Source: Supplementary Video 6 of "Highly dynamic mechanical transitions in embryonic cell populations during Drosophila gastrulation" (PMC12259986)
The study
The authors use line-scan Brillouin microscopy, coupled to a light-sheet fluorescence microscope, to map the Brillouin shift (a proxy for the longitudinal modulus) in cell populations along the dorso-ventral axis of living, intact embryos.

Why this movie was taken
It covers the dorsal population (future dorsal ectoderm and amnioserosa); companion movies cover ventral and lateral cells. An untreated embryo is shown in cross-section, dorsal side up, filmed from the end of cellularisation into gastrulation. Top: membranes (CaaX-eGFP, inverted grey: dark = signal); yellow shading marks the dorsal ectoderm cells used for quantification, presumptive amnioserosa excluded. Middle: nuclei (H2Av-mRFP, inverted grey). Bottom: Brillouin shift map, colour bar 4.98-5.22 GHz, dark purple low, yellow high. Each frame averages two consecutive resliced sections. Printed clock -8.43 to 57.29 min, about 2.1 min per frame; zero is probably the onset of ventral furrow formation. Blue scale bar probably 50 µm.

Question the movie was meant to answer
Do the shape and the Brillouin shift of dorsal cells change over this period, and if so how and when?

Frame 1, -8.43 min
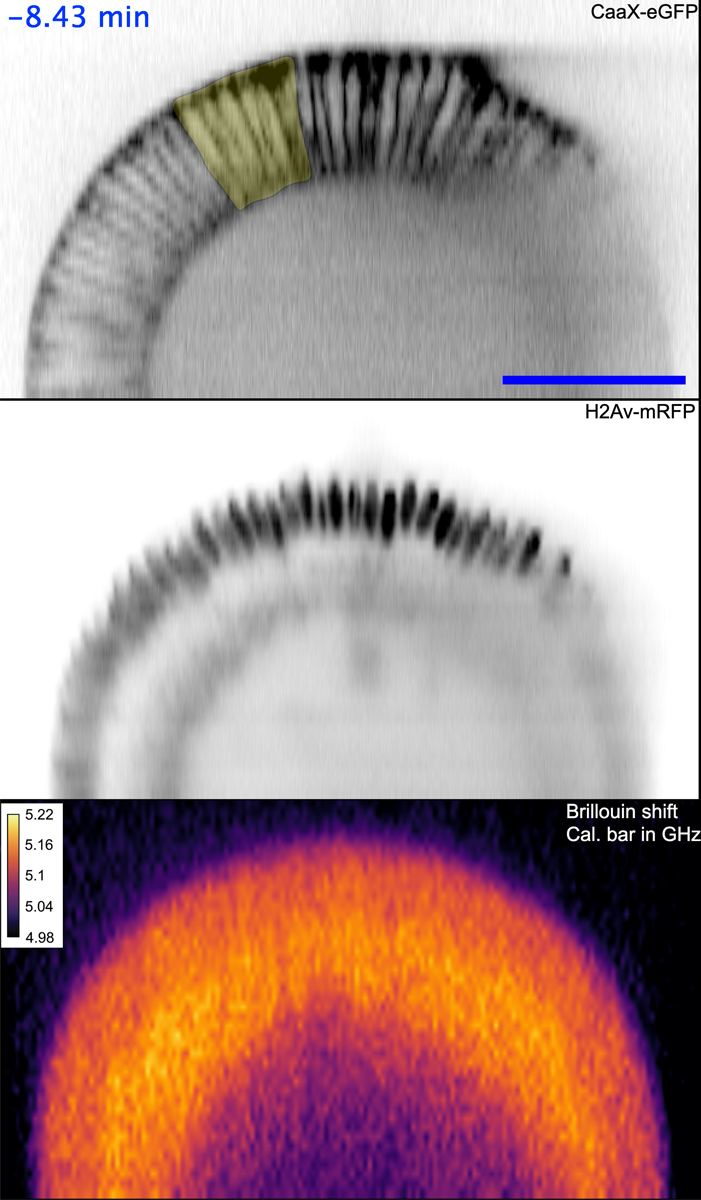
The dorsal blastoderm is a single layer of columnar epithelial cells around the yolk. It formed when membranes grew inward between the nuclei of the syncytial embryo. Low nuclear Dorsal and high Dpp signalling give these cells their fate: those around the midline, left out of the shading, become amnioserosa, while the shaded neighbours become dorsal ectoderm. In other work, ventral cells constrict and invaginate, lateral cells shift ventrally as a compact cohort and dorsal cells stretch (PMC4846315), and columnar amnioserosa cells become flat (PMC3817131). The experiment asks whether dorsal material properties change along with cell shape. The Brillouin shift stands in for the longitudinal modulus, meaning resistance to compression at GHz frequencies, and also depends on water content and density.

At this point the cells are tall, narrow and tightly packed. CaaX marks nearly straight lateral membranes reaching about 33 µm to a smooth basal boundary, so cellularisation is nearly complete. H2Av shows elongated nuclei in a row near the apical surface. The shift is already layered: intermediate apically (about 5.12 GHz), highest around the cell bases and perhaps in the cytoplasm just beneath (about 5.155 GHz), and low in the central yolk. That band probably reflects organelles or cytoskeleton concentrated basally. No folding is visible dorsally, making this the baseline.

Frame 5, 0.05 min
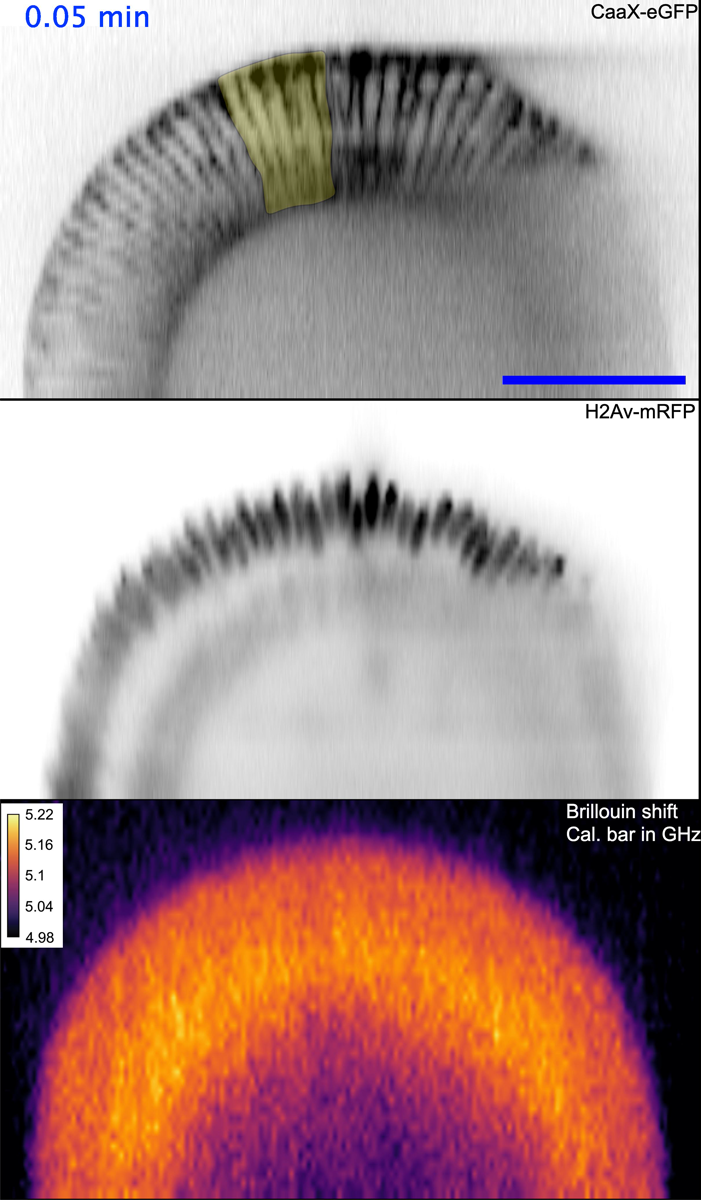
The dorsal cells are still elongating: their lateral membranes extend further into the yolk-side cytoplasm, so the shaded ectoderm lengthens from roughly 33 to 38 µm as CaaX shows the basal front advancing steadily. This growth probably uses new membrane delivered by exocytosis, as known for late cellularisation, with the actomyosin ring at each basal front narrowing later. The authors' companion dorsal recording marks the end of cellularisation near -2 min, so some of this may be elongation after the cells have closed.

The shaded group slides about 12 µm toward the crest, and nuclei on both sides of the crest move the same way at nearly the same speed. The sheet moves as one and starts before time zero, so rolling of the embryo explains the shift better than a pull. The outlined group narrows from about 38 to 33 µm mainly because its amnioserosa-facing boundary lags behind the nuclei there, so a cell lost from the outline is likelier than real compression. Neither is the ventral-ward stretching expected later.

The Brillouin layering changes little beyond noise. The high-shift band stays at similar depth while cell bases advance into it, supporting the idea that it began partly in cytoplasm not yet enclosed. So dorsal cells elongate here without a clear stiffness-related change.

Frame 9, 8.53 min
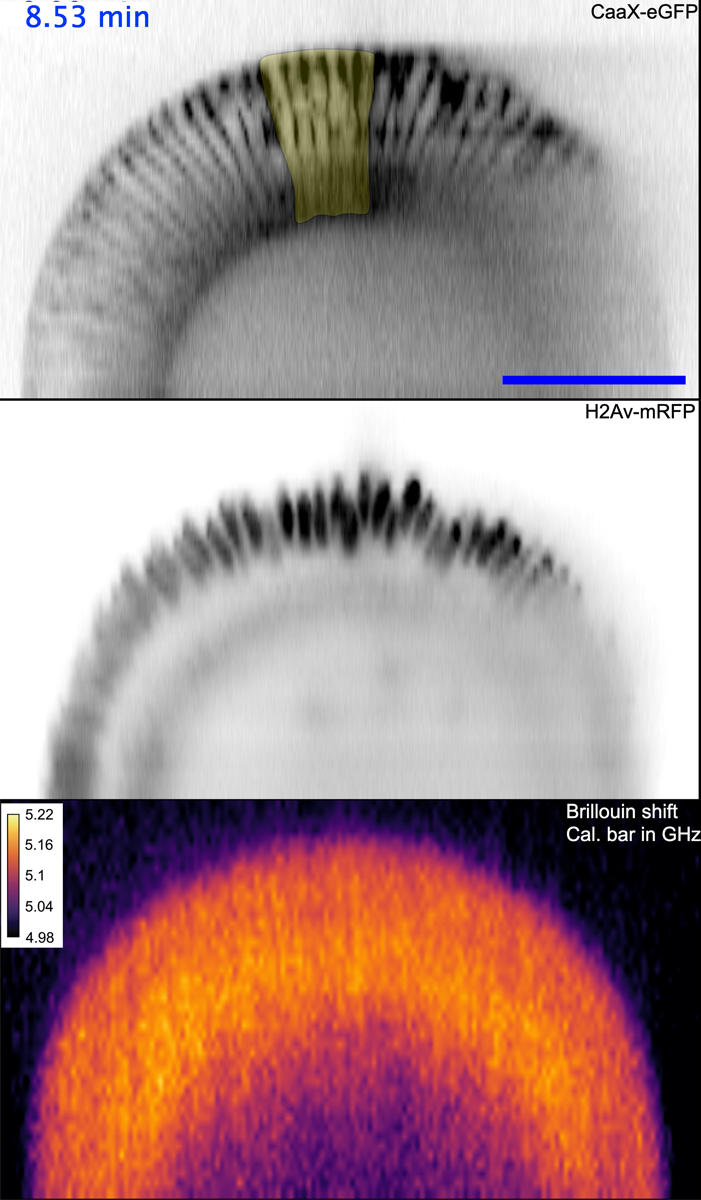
The dorsal ectoderm is still growing taller, with no sign yet of the stretching that a ventral pull should cause. CaaX outlines show shaded cells lengthening gradually from about 38 to 42-45 µm, while the group's apical and basal widths stay nearly constant. Squeezing within this plane therefore cannot explain the lengthening; added lateral membrane, or some narrowing along the head-tail axis, could. If zero marks furrow onset, ventral cells are probably already constricting out of view, so their force has not measurably deformed this patch.

H2Av shows the nuclei keeping their packed, elongated columns while the sheet slides about another 12 µm over the crest, slowing almost to a stop by the end. Ectoderm and presumptive amnioserosa still move together at one speed, continuing a motion that began before time zero, so the midline has moved with them and rolling of the embryo is the best explanation.

The Brillouin layering persists, but its high-shift band begins to dim very slightly, by about 0.005 GHz at both crest and flank, while the apical layer at these places holds. The lengthened bases now reach roughly the inner edge of the bright band, placing most of it inside the cells.

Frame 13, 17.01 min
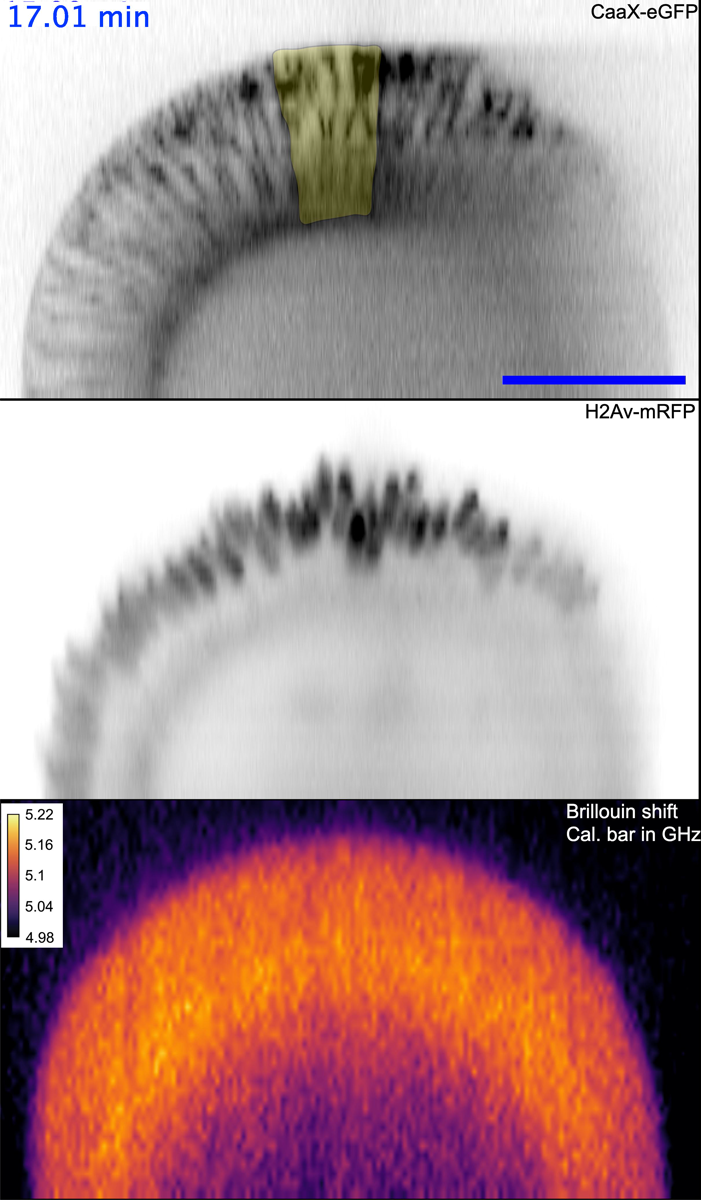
The dorsal side now feels the first movement toward the ventral side: dorsolateral neighbours of the shaded patch, still at about 10 min, begin moving ventrally by about 13 min and reach 1.5-2 µm per minute. CaaX and H2Av both show the movement fading toward the crest, where the patch barely moves, so the tissue between must start to stretch. A pull from the mesoderm invaginating out of view is the likely cause; in a companion lateral recording the neuroectoderm leaves its position at about the same clock time. The shaded cells themselves have nearly stopped lengthening, at about 45 µm, with widths almost unchanged, and their sliding over the crest has ended.

H2Av shows the even row of nuclei breaking up progressively into staggered depths: some stay apical while neighbours sink, including one dark nucleus near the crest that moves several micrometres basally. Neighbouring lateral membranes become wavier and the cells bulge unevenly. Nuclei probably outcompete one another for width in a crowded sheet, with each cell widening around its own nucleus. Weakening of apical microtubule anchoring, or cells moving through the plane, could also contribute. Mitotic rounding is unlikely, since dividing cells usually round up apically.

The Brillouin layering keeps its form, while the high-shift band dims a little further, by about 0.005 GHz, without a matching change in the apical layer.

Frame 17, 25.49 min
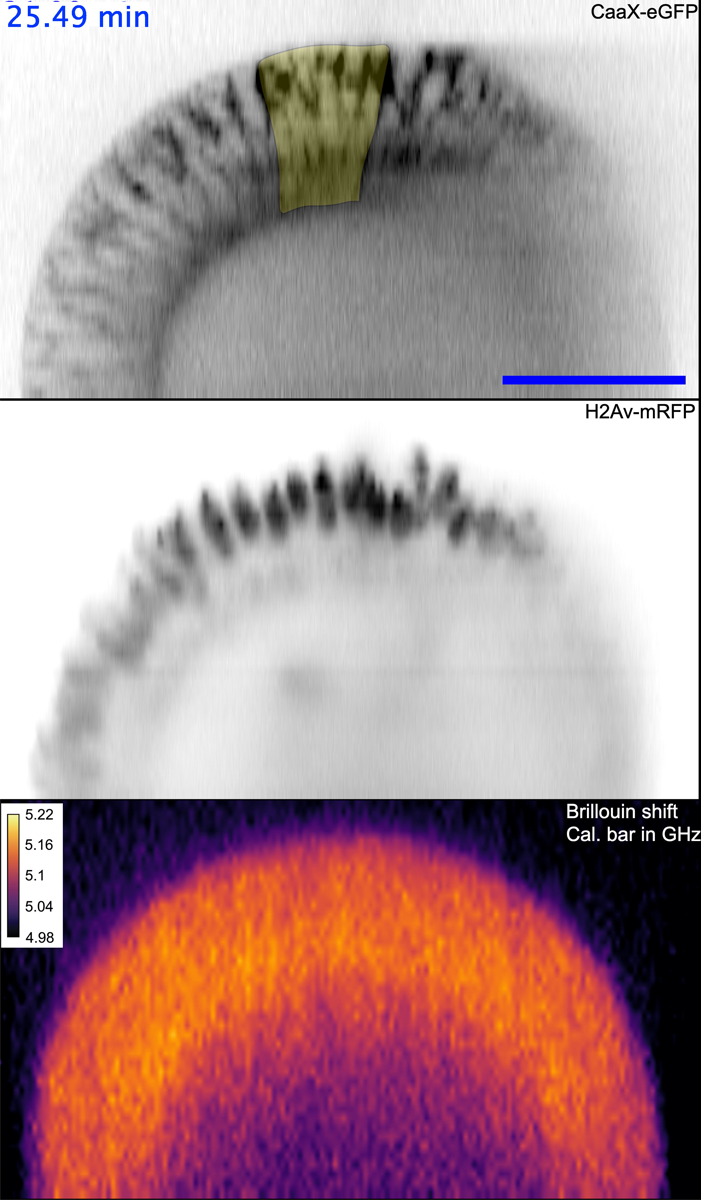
The shaded dorsal ectoderm has switched from growing taller to spreading, joining the stretch that began on its flank. CaaX outlines show the patch widening apically from about 32 to 38 µm while basal width hardly changes, and height stays near 44 µm until about 21-23 min before falling to roughly 41 µm. Nuclei at its flank edge move ventrally at about 1 µm per minute, those beyond it faster, and those near the presumptive amnioserosa drift the other way, so the sheet is diverging rather than rolling. The invaginating mesoderm, out of view, is probably pulling it, though active shortening could contribute. In a companion dorsal recording the authors place the start of flattening at about 23 min.

Across the ectoderm, H2Av nuclei separate into a more regular, widely spaced row, while those near the presumptive amnioserosa stay staggered. Spreading relieves the staggering, which supports the crowding explanation. Individual nuclei change abruptly between time points, so cells are probably also crossing the plane.

A CaaX-rich band appears about 25 µm below the surface, under the nuclei and strongest in presumptive amnioserosa; its origin is unclear, but a similar band crosses the dorsal side of that companion embryo. The Brillouin band continues its slow dimming, now about 0.013-0.016 GHz below the start, while the apical layer has changed little, so the basal zone fades before the cells have flattened much.

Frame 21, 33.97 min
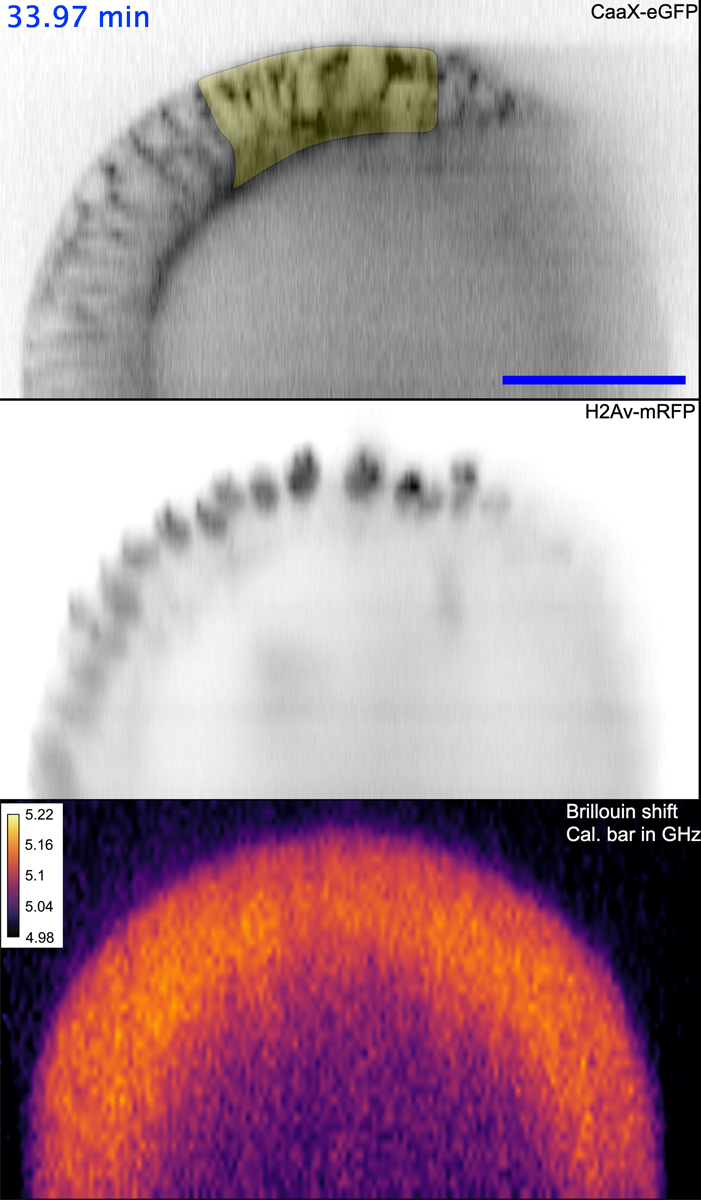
The dorsal ectoderm is now flattening rapidly. Height falls from about 41 to 23-31 µm, and nuclei over the crest move apart from about 7-9 µm to mostly 10-19 µm, so the cells are widening. The shaded outline grows more than this, from about 38 to 68 µm apically, because its amnioserosa-facing boundary jumps outward by nearly 20 µm between 25 and 30 min while nuclei there move only about 3 µm. The rise in the patch's cross-sectional area is therefore mostly a larger set of outlined cells, not proof of head-tail shortening. Flank tissue moves ventrally steadily, now 2-2.5 µm per minute, as a continued pull from invaginating tissue would produce. Lateral neighbours stay tall, and the side facing the presumptive amnioserosa is shortest, so thinning is local and graded.

H2Av nuclei become rounder and more widely spaced in a single row, as expected once crowding is relieved. The sub-nuclear CaaX band lay where cell bases appear by 27.6 min on the amnioserosa side, so it probably marked shortening bases, and the 41 µm height at 25 min may have been an overestimate.

The high-shift Brillouin layer thins and dims over the dorsal crest, its peak falling from about 5.143 to 5.128 GHz, while it is better kept on the flank. Mean shift inside the outline falls from 5.128 to 5.121 GHz. Cytoskeletal reorganisation or dilution could lower the modulus, but much of the fall is loss of the basal high-shift zone as the cells shorten.

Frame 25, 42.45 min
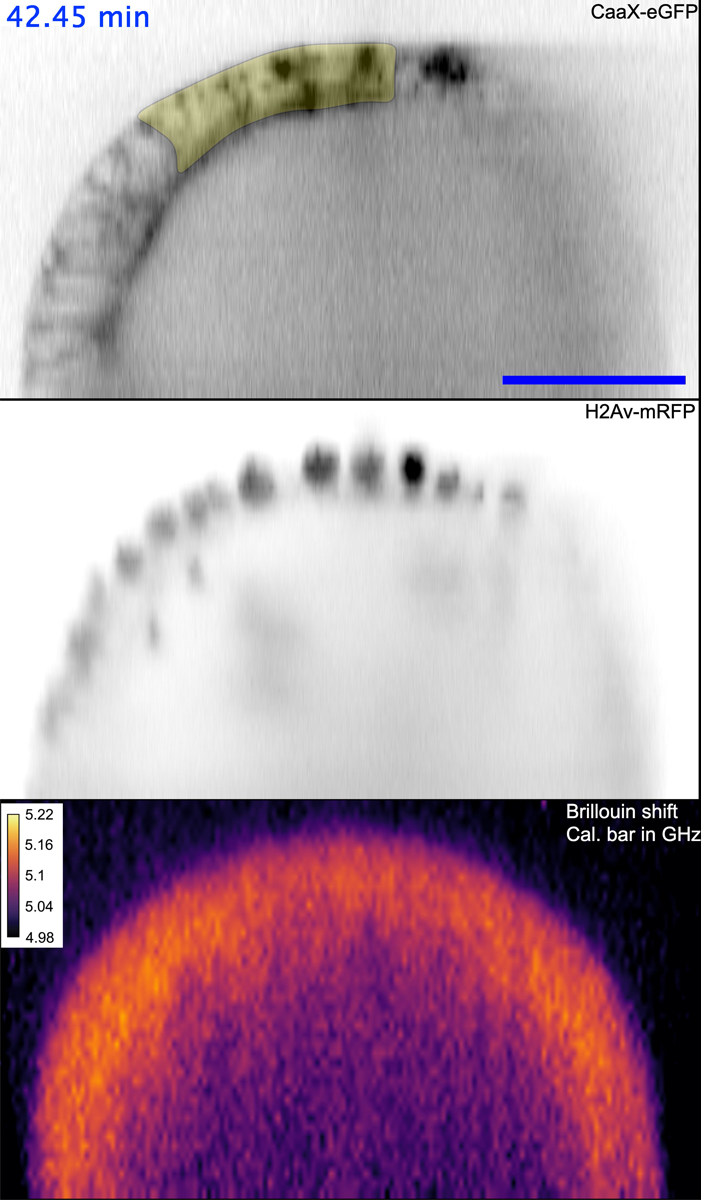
The dorsal ectoderm is becoming a thin sheet, and thinning is spreading down the flank. Shaded-cell height falls steadily to about 16-20 µm, and gaps between crest nuclei reach about 13-18 µm, so cells keep widening. The flank tissue continues ventrally at roughly 3 µm per minute. The outline follows the same cells less well: between 34 and 36 min its amnioserosa-facing boundary retreats about 13 µm although nuclei there move slightly the other way, and its flank boundary jumps ahead of the tissue and then stalls near 40 min. The fall of nearly 30% in outlined area is therefore mostly cells dropped from the outline, and the pause in its width near 78 µm is not a pause in stretching. The lateral neighbours that had stayed tall now shorten.

Presumptive amnioserosa gathers CaaX into a dense clump from 40 min, perhaps a fold or crowded membrane. A compact, intense H2Av nucleus beside it could be condensed chromatin, but one time point cannot show division. Small H2Av bodies also appear just beneath the flank epithelium; they are possibly yolk nuclei.

The high-shift Brillouin layer narrows further over the crest and now on the flank, where it remains strongest. Over the crest even the layer 5-10 µm below the surface falls slightly, from about 5.109 to 5.106 GHz, while on the flank it holds at 5.125 GHz. This hints at a small change in the cytoplasm of flattening cells, beyond the larger loss of the basal zone; yolk mixing still limits the reading near the bases.

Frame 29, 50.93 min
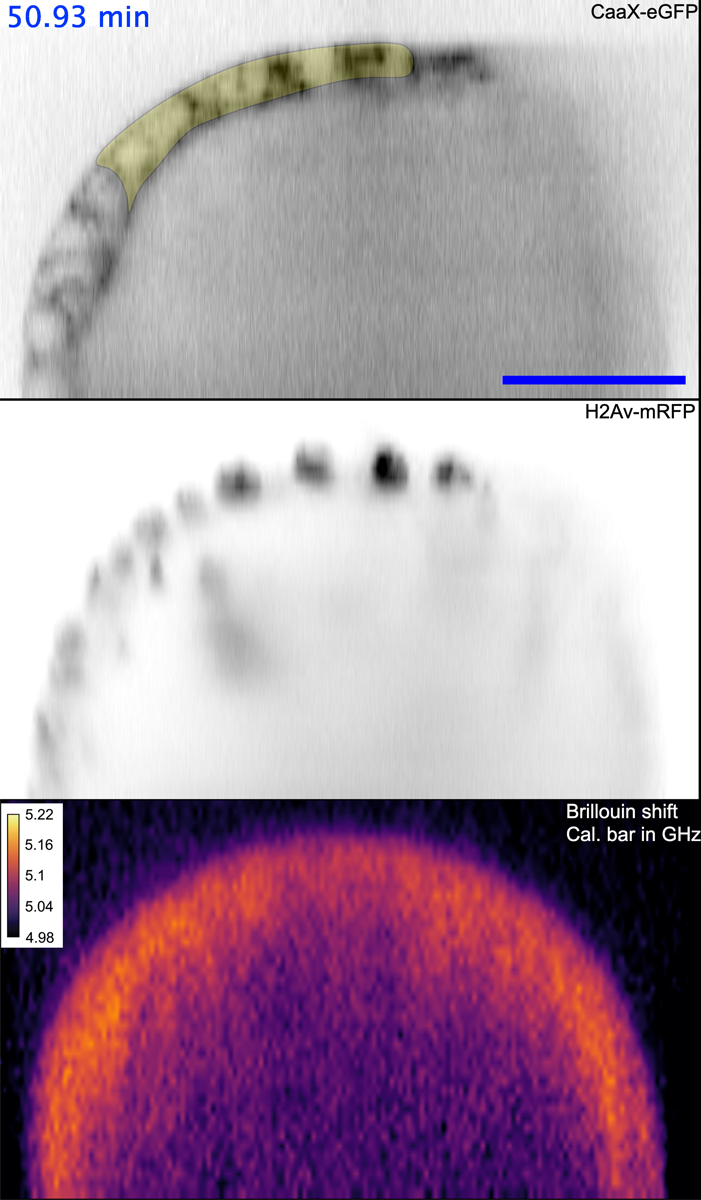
The dorsal ectoderm goes on spreading, now more slowly, and within-plane stretching accounts for most of its thinning. The patch widens apically from about 78 to 95 µm while its height falls to roughly 16 µm toward the flank and 9 µm near the presumptive amnioserosa. Cross-sectional area drops only modestly. The flank tissue still moves ventrally, but its speed falls from about 2.5 to 1.5 µm per minute, consistent with a weakening pull from lateral tissue, perhaps germband convergence.

H2Av nuclei over the crest can be followed as some of them separate, with gaps going from about 13-18 to 15-19 µm, so cells are widening. The intense nucleus noted earlier fades without yielding a visible pair, weakening the case for mitosis there. A second dense H2Av body appears in a crest nucleus at 50.93 min, which could be condensing chromatin or a nucleus entering the plane.

The presumptive amnioserosa's CaaX clump spreads into a thin sheet, suggesting a transient fold or crowding that opened. Its known active cell flattening may contribute.

The high-shift Brillouin band dims and thins further over the crest, its peak dropping from about 5.114 to 5.098 GHz, and narrows on the flanks. With cells this thin, yolk mixing increasingly limits any claim of softening.

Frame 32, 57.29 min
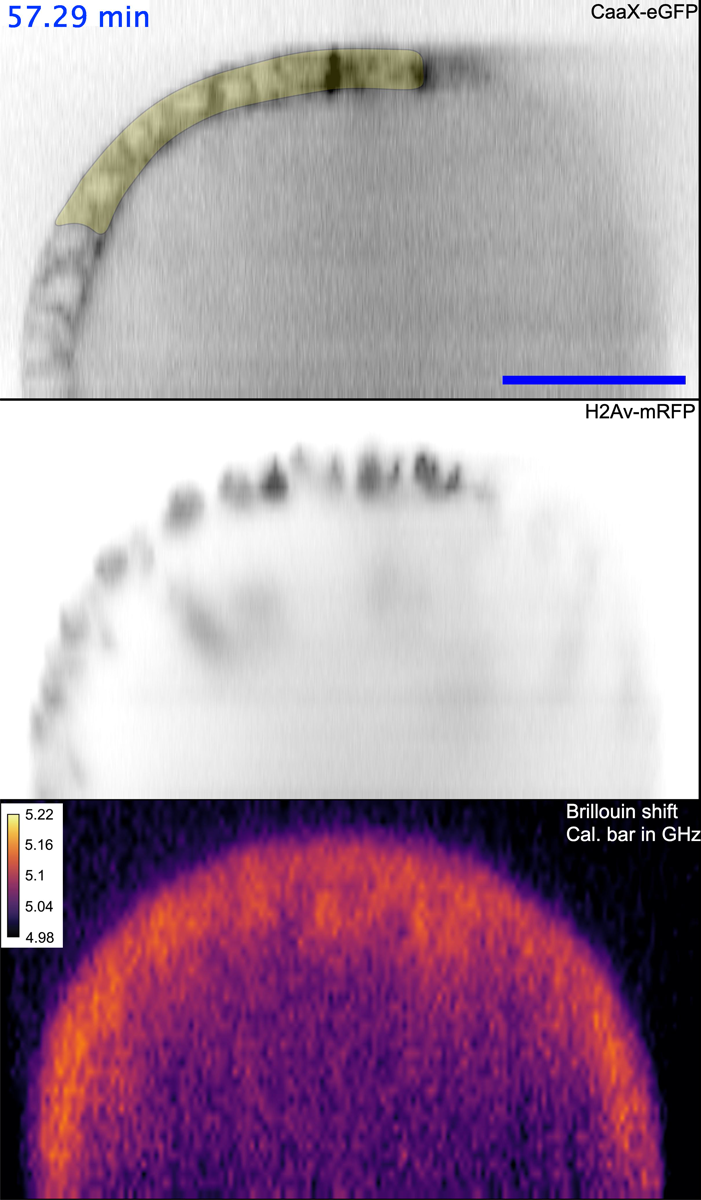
The dorsal ectoderm patch covers still more of the section, but this time largely because more cells occupy it. The outline goes from about 95 to 119 µm, mainly as its flank edge advances; between 53 and 55 min that edge jumps about 10 µm although the tissue beside it moves less than 2 µm, so the outline takes in extra flank cells. The flank thins to about 13 µm while the crest stays near 9-11 µm, evening out the sheet. Outlined area therefore rises, which in-plane stretching cannot explain.

H2Av shows a second change: between 53 and 57 min, single crest nuclei 17-21 µm apart give way to smaller, irregular nuclei only about 7-9 µm apart, raising the number in the outline from about six to ten. Cells probably entered the plane as germband extension moved the tissue; a companion surface view shows the hind part of the dorsal field shifting toward the head around this time. Mitoses are known in dorsal ectoderm around this stage, and dense H2Av bodies at 51-55 min and close pairs at 55 min leave that possible, but no clear chromosome separation is visible. A CaaX-rich line spanning the sheet at the last time point could be a lateral contact or small fold.

The Brillouin shift stays highest on the narrowing flank, and the mean inside the outline holds near 5.106 GHz. Patchy higher signal over the crest appears mostly 20-30 µm deep, well below the cells and perhaps in yolk cytoplasm, so it does not show that they re-stiffen.

